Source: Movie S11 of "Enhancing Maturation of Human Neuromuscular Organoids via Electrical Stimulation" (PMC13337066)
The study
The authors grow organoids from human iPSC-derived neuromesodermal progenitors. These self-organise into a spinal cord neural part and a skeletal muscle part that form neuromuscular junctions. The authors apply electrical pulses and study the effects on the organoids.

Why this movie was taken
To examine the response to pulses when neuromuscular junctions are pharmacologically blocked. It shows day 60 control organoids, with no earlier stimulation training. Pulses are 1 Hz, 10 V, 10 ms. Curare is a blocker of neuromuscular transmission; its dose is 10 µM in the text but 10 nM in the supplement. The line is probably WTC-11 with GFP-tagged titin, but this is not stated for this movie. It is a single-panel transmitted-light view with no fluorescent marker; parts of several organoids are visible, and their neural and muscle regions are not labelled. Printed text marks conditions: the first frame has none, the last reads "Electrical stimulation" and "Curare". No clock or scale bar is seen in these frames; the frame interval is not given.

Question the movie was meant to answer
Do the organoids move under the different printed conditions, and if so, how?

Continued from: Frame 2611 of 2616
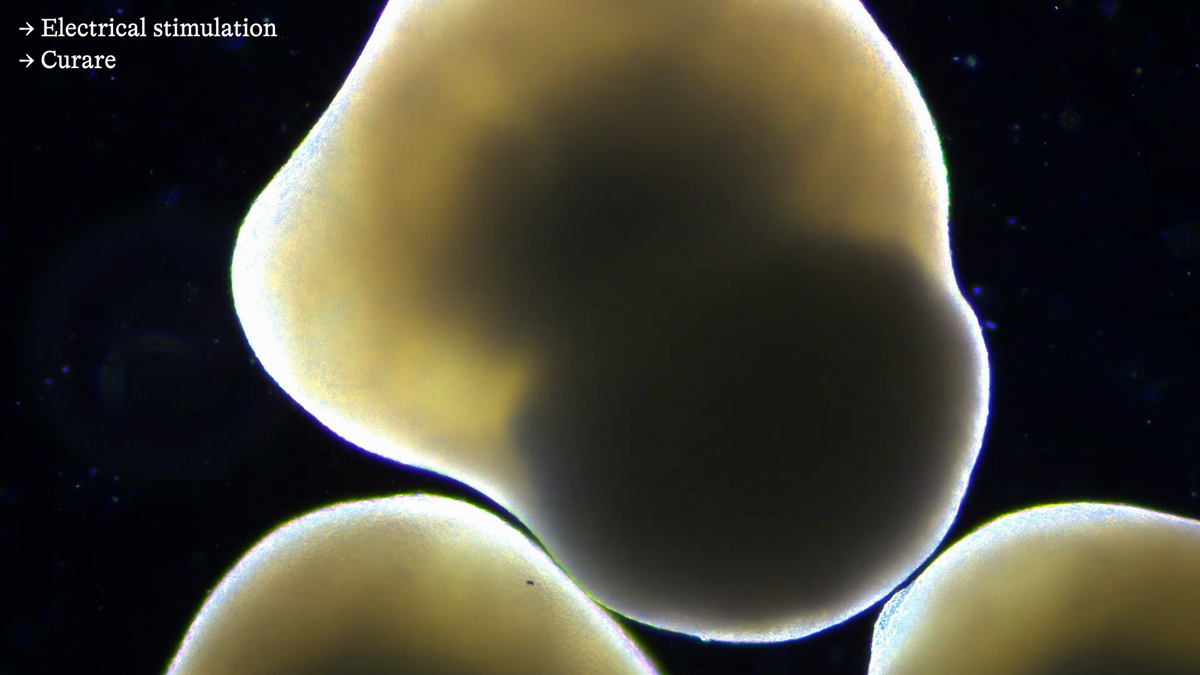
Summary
Motor neurons in these organoids release acetylcholine to excite muscle, while field pulses can excite muscle through motor axons or directly. The organoids stay still before stimulation (frames 1 to about 246). Between frames 246 and 251 the large organoid's dense lobe draws inward by about 1.2% of its width, and from then on it twitches every 24 frames: about 28 times until about frame 931, then about 69 times under curare to the end.

The twitch settles to about 1% of the lobe's width before curare and is about 0.9% just after the view changes. It then declines slowly to about 0.5% at that margin by the end, while the lobe's base moves more. There is no abrupt loss that would mark a block of transmission.

Near frame 935 the record almost certainly passes to another recording: particles rearrange, all organoids shift together and the twitch rhythm steps by about a quarter of a cycle. "Curare" is printed about 20 frames before this, so exposure time is unknown. Repeated relaxation without contracture suggests that fibres keep recycling calcium. Direct muscle excitation by the 10 ms pulses is the likeliest reason the twitches persist, with incomplete block the main alternative.

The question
Partly answered. Without stimulation, no organoid visibly moves. Under stimulation, the large organoid twitches regularly, with fast inward and slower outward phases. Under stimulation with curare, it keeps twitching on the same 24-frame repeat at nearly the same initial size. The rhythm fits 1 Hz if playback is near 24 frames per second. The neighbour beneath its flank rocks slightly in time, most near the contact, which is probably a passive push; the other shows no clear twitch.

The movement is clear for this one organoid; its route is not. The dose matters here. At muscle-type receptors of the electric ray, d-tubocurarine halves toxin binding at about 0.39 µM (PMC6319706), so 10 nM would probably leave most junctions working, whereas 12.5 µM quickly stops spontaneous contractions in other human organoids (PMC8346474). The movie has no proof of block and no curare without pulses, and the change of recording weakens the comparison of twitch size.

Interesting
First, the large organoid changes posture slowly as well as twitching. In the first part of stimulation its relaxed position creeps inward by about as much as one twitch, and part of this is lost across the change of recording. Incomplete relaxation between pulses or passive resettling could do this. The shift is clear, its cause is not. Calcium imaging and tracking after pulses stop would test it.

Second, only one organoid clearly responds. The neighbours may have less mature muscle, poorer alignment with the field, or fibres out of view. The difference is fairly sure; the cause is a guess. Rotating the dish and staining for muscle and junctions afterwards would help.

Third, each twitch combines a shift of the whole organoid toward its lighter tip with a change of shape, so strain crosses the whole tissue. Which part generates force is unknown, and the pulses might also move the fluid a little. Titin-GFP imaging, if the line carries it, could locate shortening sarcomeres, while pulse-width tests plus tetrodotoxin or a myosin inhibitor would help separate axonal, muscle and field-driven motion.

